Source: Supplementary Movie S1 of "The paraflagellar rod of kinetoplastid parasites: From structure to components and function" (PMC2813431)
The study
The authors review the paraflagellar rod, a lattice-like structure that runs beside the axoneme in the flagellum of trypanosomes and their relatives, covering its proteins and possible functions. One tool is snl2, a Trypanosoma brucei line in which doxycycline switches on RNA interference against the rod protein PFR2.

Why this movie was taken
According to its caption, it shows procyclic (insect-stage) snl2 cells without RNAi induction, as the comparison for a second movie of induced cells. Live cells are in a culture flask in SDM79 medium with 10% FBS and haemin. In this form the flagellum is attached along the cell body. Single greyscale transmitted-light panel, no fluorescent marker; 500 frames. Frame interval, magnification and scale are not given. The frames carry no label, so the uninduced condition rests on the caption and file order alone.

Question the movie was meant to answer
How do the cells and their flagella behave in culture when RNAi has not been induced?

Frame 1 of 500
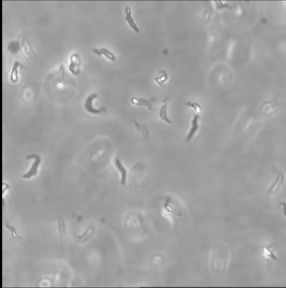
These are procyclic *Trypanosoma brucei*, single cells that each swim with one flagellum attached along the body. In this species, as known from other work, the flagellum emerges from a pocket near the posterior end and follows the body forward to a short free tip. Dynein motors slide the axoneme's microtubule doublets to bend it. The paraflagellar rod, built mainly of PFR1 and PFR2, is linked to the axoneme and has been proposed to act as a spring that stores and transmits the energy of the beat (PMC3250385). Waves usually run from tip to base and pull the cell forward, tip first. Because the flagellum is tethered, each bend also deforms the body against its elastic cortex of microtubules.

Without doxycycline, snl2 cells should still make PFR2 and build a rod, so this movie sets the motility baseline for induced cells. A comparable PFR2 RNAi line leaks slightly without inducer (PMC549545), so the baseline may not be fully wild type. The rod itself cannot be resolved here.

The cells lie mostly singly and at many depths, some sharp and others reduced to out-of-focus rings, as expected of a population suspended through the medium rather than all settled on the flask floor. Their bodies are variously straight, hooked and strongly crescent-shaped, which fits cells caught at different phases of bending. One frame cannot separate active beating from fixed shape or drift, so motility remains to be shown.

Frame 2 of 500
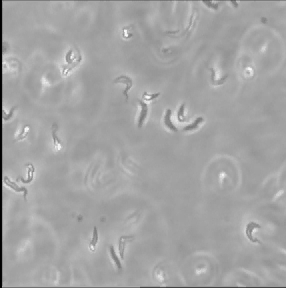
The whole population is replaced in one frame step, which swimming cannot do. Hardly any cell can be matched to its earlier position: the thick crescent-shaped cell and its neighbours are gone, and sharply hooked or doubly bent cells occupy other sites and depths, including the out-of-focus layers. Frame 1 therefore almost certainly comes from another moment and was placed out of sequence, so this step carries no motility information. Frame 2 is better taken as the real start.

At this scale viscosity stops a cell almost as soon as its flagellum stops pushing, so displacement needs continued beating or moving fluid. Known swimming speeds are of the order of 5 to 20 µm per second, depending on whether net or path length is counted (PMC9536576), and cells beat many times a second; neither can be judged from these two frames.

The few small dark specks that stay put are no guide to the fluid. The same pattern of specks recurs in the companion movie of induced cells, so they sit in the imaging path and not in the medium. Drift must be judged from the cells themselves.

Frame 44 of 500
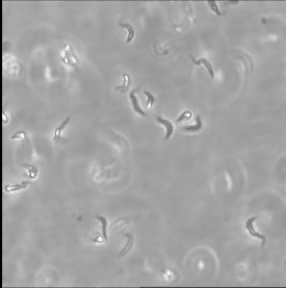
The cells are beating and bending actively, but over this stretch most make little net headway. Individual cells can be followed from frame to frame, and their shapes change smoothly enough that bends can be seen to form and relax.

The cell to the right of the central group alternates between hooked, straight and arched while staying near its place. The lower-right cell passes back and forth between C and S shapes. Neighbours turn from in-plane crescents to compact, bright, nearly end-on profiles and back, so they tumble or roll in depth. One cell in the lower group travels more than a body length past two neighbours that barely move, which argues for self-propulsion over bulk flow.

Such mixed behaviour fits an attached, working flagellum: waves flex the whole body, and changes in beat probably reorient it. Beat direction and frequency remain unresolved.

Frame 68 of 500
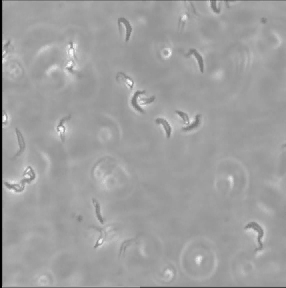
The cells keep deforming their bodies vigorously, but most spend this motion on bending and turning rather than travelling. The lower-right cell goes from S-shaped to nearly straight, then arches to the opposite side, so its curvature reverses, as expected of a beating flagellum and not of a fixed body shape. One cell near the left edge unfolds from a compact crescent to a long spindle; another foreshortens and brightens where it is, probably tilting out of the focal plane.

Net progress is clearest in the upper cell of the lower group, which advances roughly three-quarters of a body length while its two neighbours stay put. This again favours self-propulsion over flow.

Several cells stay paired: two central neighbours close into a ring, then nest together, each still flexing. They might be daughters late in division, which in procyclics stay joined by a thin bridge from the posterior end of one daughter to the side of the other (PMC4159584), or simply entangled or touching; no connection is resolved. A tether would limit their travel, but single cells also remain local, probably through frequent reorientation.

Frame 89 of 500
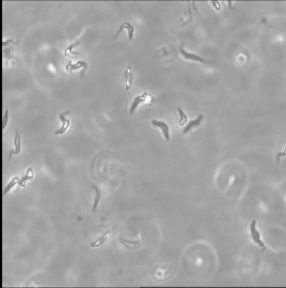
The cells keep beating, and the force still goes more into turning and reshaping them than into travel. The upper-right cell swings from a steep to a shallow angle, passing through a deep curve near frame 82, yet stays close to its site. A beat that bends one end of the body more than the other would produce such a turn, though rolling in depth could contribute.

The slender cell near the left edge keeps a fairly straight body while its thin end develops a sharp kink. That end is probably the anterior, where the body tapers and is most easily bent by the flagellum; a tip-initiated wave would fit, but no travelling wave is followed here.

The upper cell of the lower group gains roughly another half body length and leaves its local neighbours behind. The left-edge pair unfolds from a compact tangle into a zigzag yet stays together, favouring attachment over a passing touch, without distinguishing late division from entanglement.

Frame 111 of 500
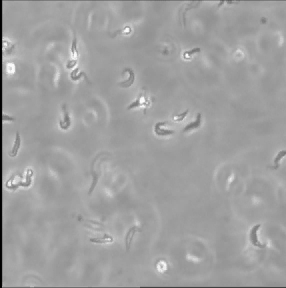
The cells keep beating in place, and their bends form and relax repeatedly, as expected of an attached flagellum driving an elastic body. The central arched cell first straightens somewhat, then reverses its curvature near frame 100 and tightens into a C by frame 111. The slender left-edge cell loses its sharp kink by frame 93 and stays nearly straight after a brief mild bend, so the kink was transient flexure, not fixed shape.

Reorientation follows different courses. The straight cell at the left edge swings smoothly through about a quarter turn, whereas the upper-right cell steepens, foreshortens to an almost end-on profile near frame 107 and then partly re-extends, which points to tilting in depth. Neighbours turn by different amounts, arguing against one shared rotating flow.

The upper cell of the lower group again gains roughly half a body length. The left-edge pair folds into a loop and reopens without separating, strengthening the case for attachment or entanglement.

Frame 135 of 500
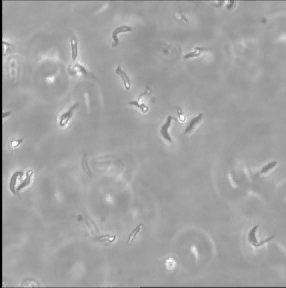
The flagella keep bending and releasing the cells' bodies, and most of that work is still spent on reshaping and turning. The central arched cell hooks, passes through an S near frame 131 and ends almost straight. A cell to its left opens from a hook into a broad crescent by frame 119, then folds into a loop again, staying near its site. Such out-and-back bending fits repeated active strokes working against the elastic cortex.

In the lower-right cell, curvature ends up concentrated at a sharp angle, with the thin, probably anterior end extended. This suggests that bending differs along the body, although no travelling wave can be followed.

The slender left-edge cell first swings shallower, then shortens to a bright, compact profile by frame 135, probably tilting in depth. The cell that left the lower group keeps travelling: it gains most of another body length while blurring out of the focal plane, so its swimming is sustained and partly in depth. A second swimmer, in from the right edge, heads inward with its thin end leading. The left-edge pair closes from a zigzag into two bodies converging at one end; this is compatible with contact or late division, but a connection remains unresolved.

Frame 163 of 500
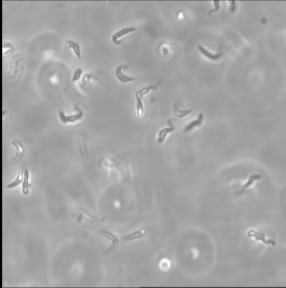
The attached flagella keep driving large bends that the elastic bodies relax and re-form, and net travel stays small in most cells. The cell left of the central group is bent into a C near frame 140, unhooks to an almost straight profile by frame 149, then curves the opposite way into a U by frame 158 and starts to open again. Its bright, foreshortened end at the straight stage suggests that it also rolled in depth, so the reversal need not be pure in-plane beating. The upper-right cell goes from a tight arch to the opposite crescent while shifting about half a body length.

The exception is the swimmer that came in from the right edge, which flexes continually yet advances about two-thirds of a body length inward, thin end first. Bending and progress can thus go together.

The lower-right cell straightens from its sharp angle into a body with several shallow undulations. More than one bend can therefore coexist along it, as expected of a wave, although its direction is unresolved.

The slender left-edge cell re-extends after frame 154, supporting tilt in depth. The left-edge pair stays together, but its apparent contact moves from the lower ends to higher up, weakening a fixed junction; overlap in depth could mislead.

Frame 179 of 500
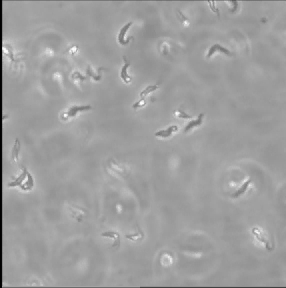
The flagella keep reshaping most bodies faster than they move them. The upper-right cell shows this most cleanly: its crescent flattens to almost straight by frames 168–171, then bends into the opposite arch by frame 174 and sharpens to a V, while the cell shifts only slightly. The near-straight stage without strong foreshortening favours real bending over rolling, though rotation about the long axis could also invert the curve.

The U-shaped cell left of the central group opens more gradually. One arm unhooks first and swings outward, and the body is nearly straight by frame 179. Such sequential unbending would fit a bend moving along the attached flagellum, but its origin is not resolved. In the upper-left pair, one cell ends in a zigzag with a fine extended tip, probably its anterior end. The swimmer from the right edge keeps on course and gains about half a body length.

The left-edge pair remains together, now converging at its upper ends. This changing contact again argues against one fixed junction and leaves entanglement possible.

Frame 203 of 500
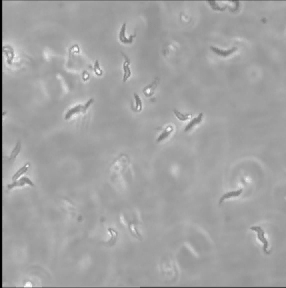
The flagella keep driving bends that build and relax, and again most cells gain more change of shape than distance. The thick cell left of the central group, straight at the start, arches by frame 183, tightens until about frame 191, then opens to nearly straight by frame 203. Its thin end stays angled outward for much of this, consistent with bending that differs along the body. The upper-right cell reverses from an arch through straight into a U by frame 191, then flattens and re-bends the same way, so successive bends are not strictly alternating in this view.

The swimmer from the right edge, now the upper of two lower-right cells, again moves about half a body length with its thin end leading. Its steady heading sets it apart from neighbours that flex in place.

Two cells near the bottom become compact and bright around frames 183–195, then re-extend. Sharp in-plane neighbours argue against a focus change; both probably tilted in depth, perhaps through shared local flow.

The central pair starts almost end to end but shows a gap by frames 199–203. This weakens a tight tether, though a thin link could be missed. The left-edge pair stays together while both bodies reshape.

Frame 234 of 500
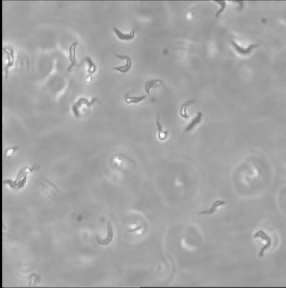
The flagella keep one cell on a sustained course while others reshape. The upper of the two lower-right cells, the swimmer that came in from the right edge, advances a further two-thirds to three-quarters of a body length, its thin, probably anterior end leading. Neighbours do not share the motion, and the direction matches the known tip-first swimming of trypanosomes. The upper-right cell also shifts by over half a body length as its body alternates between U and arch: a full cycle takes about 15 frames (U at 203, 218 and 234) and passes through straight about every 7. This may not be the beat itself. Free-swimming trypanosomes also roll about their long axis at roughly 2 turns per second, several beats per turn (PMC9536576), and a rolling bent body would look the same; a faster beat could also be undersampled.

The thick cell left of the centre gives the best hint of wave order. It folds into a U by frame 213, then its thin end bends the opposite way while the thick end stays hooked (frame 219), and an arch occupies the body by frame 229. This fits a bend starting near the tip and spreading baseward, though rolling could contribute.

The straight cell in the right-hand central pair barely changes, so activity is uneven. The upper-left pair tumbles together with its ends repeatedly meeting, compatible with late division or entanglement.

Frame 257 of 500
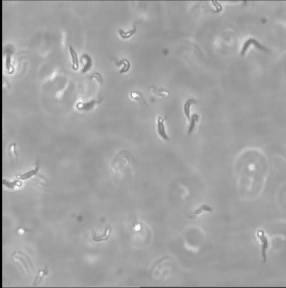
The flagella keep flexing the bodies, and the cell that seemed least active now shows it was not paralysed. The straight cell in the right-hand central pair becomes slightly wavy near frame 245 and ends with a hooked upper end, so its earlier stillness was temporary, perhaps a pause or a beat hidden by orientation.

The upper-right cell turns from U to arch within about a dozen frames, then keeps the arch, sharpening it to a V while shifting under half a body length. This uneven timing weakens the regular 15-frame rhythm noted earlier. The upper of the lower-right cells advances thin end first by about half a body length, at nearly the same pace as before. It swings from U to arch and back about every 11 to 12 frames, so its steady progress goes with a steady cycle of bending or rolling.

The thick cell left of centre unfolds through a shallow S by frame 245, then shortens with a bright blunt end, probably tilting in depth. The left-edge pair stays together, now meeting nearly end to end. This contact has changed again, so neither late division nor entanglement is excluded.

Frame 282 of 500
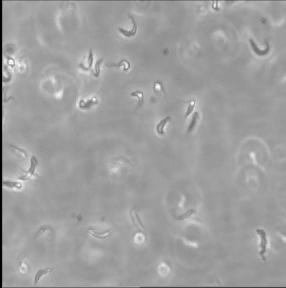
The flagella keep turning most of their work into bending and rolling, while one cell goes on converting it into travel. The upper of the lower-right cells moves a little over half a body length with its thin, probably anterior end leading, at an almost unchanged pace. Nearby cells do not move with it, which supports tip-first self-propulsion.

The thick cell left of centre gives useful evidence of rolling. It opens into a broad U by frame 265, then shortens in place and shows a bright spot at each end by frame 274. A U-shaped body turning so that both arms point along the viewing axis would look like this, although further folding could contribute.

The upper-right cell switches from arch to U by frame 265 and keeps that side, tightening and loosening, so reversal is again faster than the hold that follows. The right-hand central pair relaxes its hooks and ends straight and staggered side by side, weakening a fixed link between their ends. The left-edge pair lines up end to end, then its upper cell pivots steeply, still close to its partner.

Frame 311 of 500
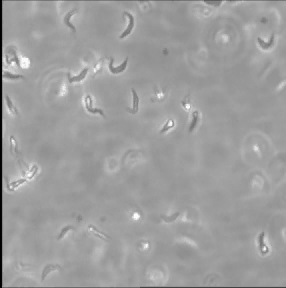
The flagella are moving some cells steadily while others only bend, which suits independently powered swimmers. Near the bottom, one cell shifts more than a body length toward the centre, while the long-distance swimmer right of centre advances roughly half a body length the opposite way, apparently thin end first. One bulk flow cannot explain opposite motions among neighbours in nearly the same focus.

The upper-right cell completes a full cycle: U, nearly straight by frame 292, arch by 297, nearly straight at 306, then U again by 311. The whole cycle takes about 25 frames, against about 15 earlier, so the same cell changes its pace; a faster beat could still be undersampled.

The thick cell left of centre re-extends into an L with its thin, probably anterior tip outward, then hooks its opposite end, supporting tilt rather than lasting collapse. In the right-hand central pair, one cell tips nearly end-on while its partner barely changes.

The left-edge "pair" now looks like three cells, with a thin end from the upper one reaching the others, so entanglement or clustering fits better than simple division, though overlap remains possible.

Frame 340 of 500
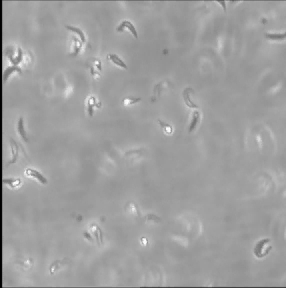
Some flagella now carry their cells over real distances, while others only fold or tilt their bodies. The clearest traveller is the cell above the thick left-of-centre cell: it stays put as it goes from a shallow bend to an arch by frame 321, then moves about a body length by frame 340, ending against its upper neighbour. Out-of-focus bodies crossing its path leave its identity slightly uncertain. The straight left-edge cell advances about a body length despite transient hooks, so strong bending need not stop progress.

The upper-right cell changes from U to arch by frame 325, holds that side to about frame 335, then straightens, so the time it spends on each side varies and no fixed rhythm describes it. Meanwhile it drifts steadily toward the right edge, thin end first.

In the right-hand central pair, the upper cell re-extends into a crescent while its partner stays straight, perhaps pausing. In the left-edge group, the two lower bodies separate by a visible gap, favouring temporary contact; a thin strand still reaches toward the upper cell, possibly a slender anterior end or flagellum.

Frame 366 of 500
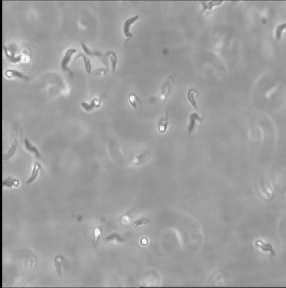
The flagella are now pulling apart some of the cells that had been close together, so these contacts look temporary. The two overlapping cells at upper left unfold from their tangle and flex independently: one becomes an arched crescent and the other a zigzag, with roughly a body length between them by frame 366. This favours contact or loose entanglement over a lasting tether, although final separation after division would look similar. A third cell now lies between them, but crossings make its track uncertain.

The straight cell at the left edge advances most of a body length, passing through an S near frame 349, so bending again accompanies progress. The cell below it bends into a U, reverses to a crescent and turns steeply while staying local. In the right-hand central pair, the lower cell becomes wavy, then hooks its upper end from about frame 357, supporting an earlier pause rather than paralysis.

The crescent near the top swings steep and shows a fine process at its lower end, probably the anterior tip with its free flagellum.

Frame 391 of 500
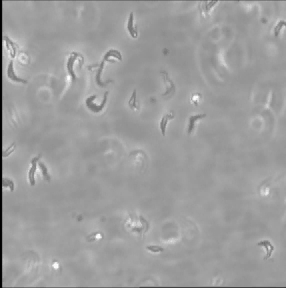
The flagella are now bringing separate cells together, which shows that close contacts can form simply through swimming. The formerly straight left-edge cell moves down onto its lower neighbour, touches it by frame 374, overlaps it around frame 379, then lies beside it. Two upper-left cells also cross into a Y near frame 379, but their contact flickers: they are apart by frame 384, crossed again at 386–387, apart at 389 and touching once more at 391. Contacts this brief point to collision, as the cells flex against each other, more than to a tether, though cell identity is uncertain in the crossings and overlap in depth remains possible.

The thick cell left of centre unfolds into a broad U by frame 374, tightens into a hook by frame 383, then loosens slightly, without reversing its curve or travelling far. Its beat is probably biased to one side, or faster reversals are missed. In the right-hand central pair, the lower cell keeps its upper hook throughout, suggesting a held bend, while its partner stays mostly compact, probably tilted in depth. An arched bottom cell advances nearly a body length while others nearby stay local, so activity remains uneven.

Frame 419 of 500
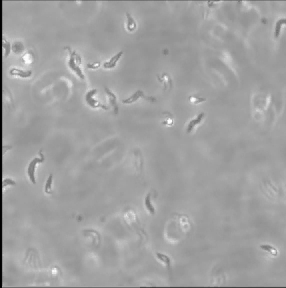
The flagella are undoing the contacts they had just made, so swimming alone can both bring these cells together and part them. The two upper-left cells that met in a Y are apart by frame 392. The lower one passes through a hook near frame 396 and straightens by frame 400, when its end briefly lines up with the upper cell again, then travels to the thick U-shaped cell, where it keeps flexing alongside. The left-edge pair also separates: one cell moves most of a body length away while the other stays and bends its thin, probably anterior, end. These partings favour collision or loose entanglement, not a lasting tether.

The thick cell closes almost into a ring by frame 410, then reopens with its thin end outward. It still does not reverse its curve, which again suggests a one-sided beat or missed reversals.

In the right-hand central pair, the lower cell releases its long-held hook by about frame 399 and then stays nearly straight, so that bend was a held state and not fixed shape. The compact cell left of this pair unfolds into a shallow U by frame 414, then an arch by 419, either beating or rolling.

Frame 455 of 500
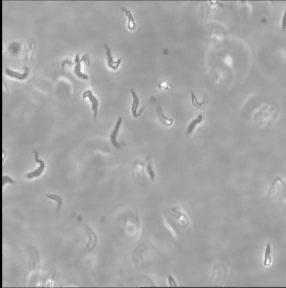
The flagella are again converting bending into travel in several cells, and in different directions. The slender cell that had reached the thick U-shaped cell touches its tip near frame 425, pulls free and moves about a body length away, its thin, probably anterior, end leading. One lower-central cell moves more than a body length toward the central group while another near the bottom heads the opposite way. Such opposite courses, with other cells staying local, are better explained by self-propulsion than by bulk flow.

The thick cell passes through an S around frames 425–431, shortens with a bright end, then arches the other way, its thin end swinging through about a quarter turn. Its earlier one-sided bend was therefore temporary, although rolling may contribute. The lower-left cell gives a cleaner reversal: its crescent becomes straighter and wavy by frames 437–443, then curves oppositely.

The lower cell of the right-hand pair remains nearly straight, so activity is still uneven. At upper left, a small cell joins its neighbours and overlaps them, again consistent with transient encounters.

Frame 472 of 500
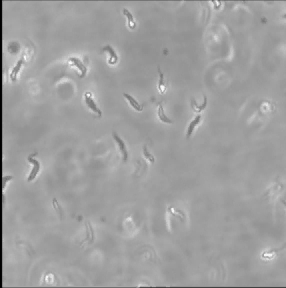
The flagella are bending some bodies through quick, complete cycles, while most cells gain little distance. The slender cell below the central group shows this best: bent one way at frame 455, it straightens, arches the opposite way by frame 461, returns to its first side by 466, passes through an S at 469 and is nearly straight by 472. This cycle takes roughly 11 frames and carries the cell about half a body length, so the 15-frame spacing noted in another cell is not a shared beat period; faster beats could still be missed.

In the lower-left cell, the thin, probably anterior, end hooks, extends by frame 466 and hooks again, while the thicker end changes less. This fits bending that begins near the tip or is simply easiest there.

The left-edge cell pivots steeply, and the compact central cell re-extends, probably tilting back into the focal plane. In the upper-left cluster, two cells come to lie side by side by frame 469, then overlap, leaving their contact unresolved.

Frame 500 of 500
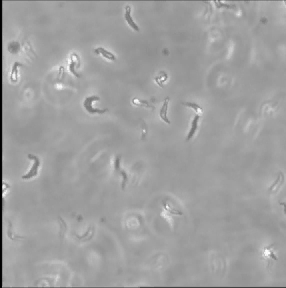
The flagella end the recording as they have worked throughout, repeatedly bending the bodies and only sometimes carrying them away. The thick cell left of the centre makes two rounds of folding: it curls into a C by frame 477, looks straight with a bright end at 486, and is a C again by 495. Both curls open the same way while the cell stays put, suggesting a one-sided beat, though rolling may produce the straight view.

The slender cell below the central group flexes through an arch and ends in an S, having moved nearly a body length, while a smaller neighbour travels the opposite way and fades from focus. Independent propulsion explains this better than flow.

In the right-hand pair, the upper cell curls and swings open around its almost motionless, straight partner. They may be adhering or late in division, but no link is resolved.

Overall, these presumed uninduced cells show vigorous, reversible bending with intermittent, uneven travel. Without induced cells or a time scale, the movie cannot show what PFR2 itself contributes.

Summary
Procyclic trypanosomes swim by beating a flagellum attached along the body. As known from other work, dynein bends the axoneme, the paraflagellar rod probably tunes that bending, and the tethered body deforms against its microtubule cortex. Here the bodies flexed repeatedly, reversing curvature or passing through S shapes, and many probably tilted or rolled. Most tracked cells gained little distance, typically about a fifth of a body length in 40 frames. A minority swam persistently. One left the lower group and covered about four body lengths in frames 2–135 before leaving focus. Another entered at the right edge near frame 82 and moved inward at an almost constant pace, about a body length per 45 frames, thin end first, beyond frame 300. The upper-right cell covered about three body lengths between about frames 111 and 335. Others moved in opposing directions (282–311, 419–455), and cells met and parted (340–419). Bending and uneven travel continued to the end.

Frame 1 is a late frame placed first: it differs from frame 500 by no more than one ordinary step, so the sequence really starts at frame 2. The small dark specks recur in the companion movie and lie in the imaging path, so they say nothing about flow. The evidence against bulk flow is that neighbours move differently or oppositely and that tracked cells share little common drift.

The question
The movie answers this partly. It clearly shows that presumed uninduced cells are motile: bodies bend both ways (upper-right cell, frames 163–179 and 282–311), and some propel themselves over several body lengths. Vigorous bending with little progress need not mean a defect: in other work uninduced procyclics had a path speed near 20 µm per second but a net speed near 5 (PMC9536576). Flagellar behaviour is mostly inferred from body shape. Apparent U-to-arch cycles took about 11 to 25 frames and differed between cells and over time; they could be beats or the slower roll of a bent body. Wave order is only hinted at near frames 213–229, and beat frequency, absolute speed and the rod are unresolved. No label confirms the uninduced state, and PFR2 RNAi can leak without inducer (PMC549545). In the companion movie of induced cells, followed bodies keep nearly the same shape for tens of frames while many drift slowly together. That contrast fits the paralysis reported after PFR2 silencing (PMC549545), but this movie alone assigns nothing to PFR2.

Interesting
First, the straight cell in the right-hand pair flexed strongly until about frame 100, was almost still around 234, wavy or hooked in 245–257, held a hook from about 357 to 395, and was nearly motionless by 500, all within roughly a quarter of a body length of one site. Its flagellum may switch between active and paused states, or the cell may be stuck to the flask, dividing or damaged. Confidence is moderate for the pauses and low for their cause. High-speed imaging with viability and cell-cycle markers would test it.

Second, the thick cell left of centre folded repeatedly to one side (366–419, 472–500), yet reversed near 455 and earlier (140–158, 213–229). Its beat may have a temporary bias that turns the cell, but rolling or undersampling could mimic this. Confidence is low. Fast three-dimensional imaging of a labelled flagellum would decide.

Third, the left-edge cells stayed close for much of the movie while their apparent contacts shifted, and other pairs met and parted within a few frames (376–400). Transient adhesion, entanglement or late division are possible; dividing procyclics would be joined by a bridge from the posterior end of one daughter to the side of the other (PMC4159584), which is not resolved here. Confidence is moderate that some contacts are temporary. Mixing two differently labelled populations would separate encounters from sister cells.

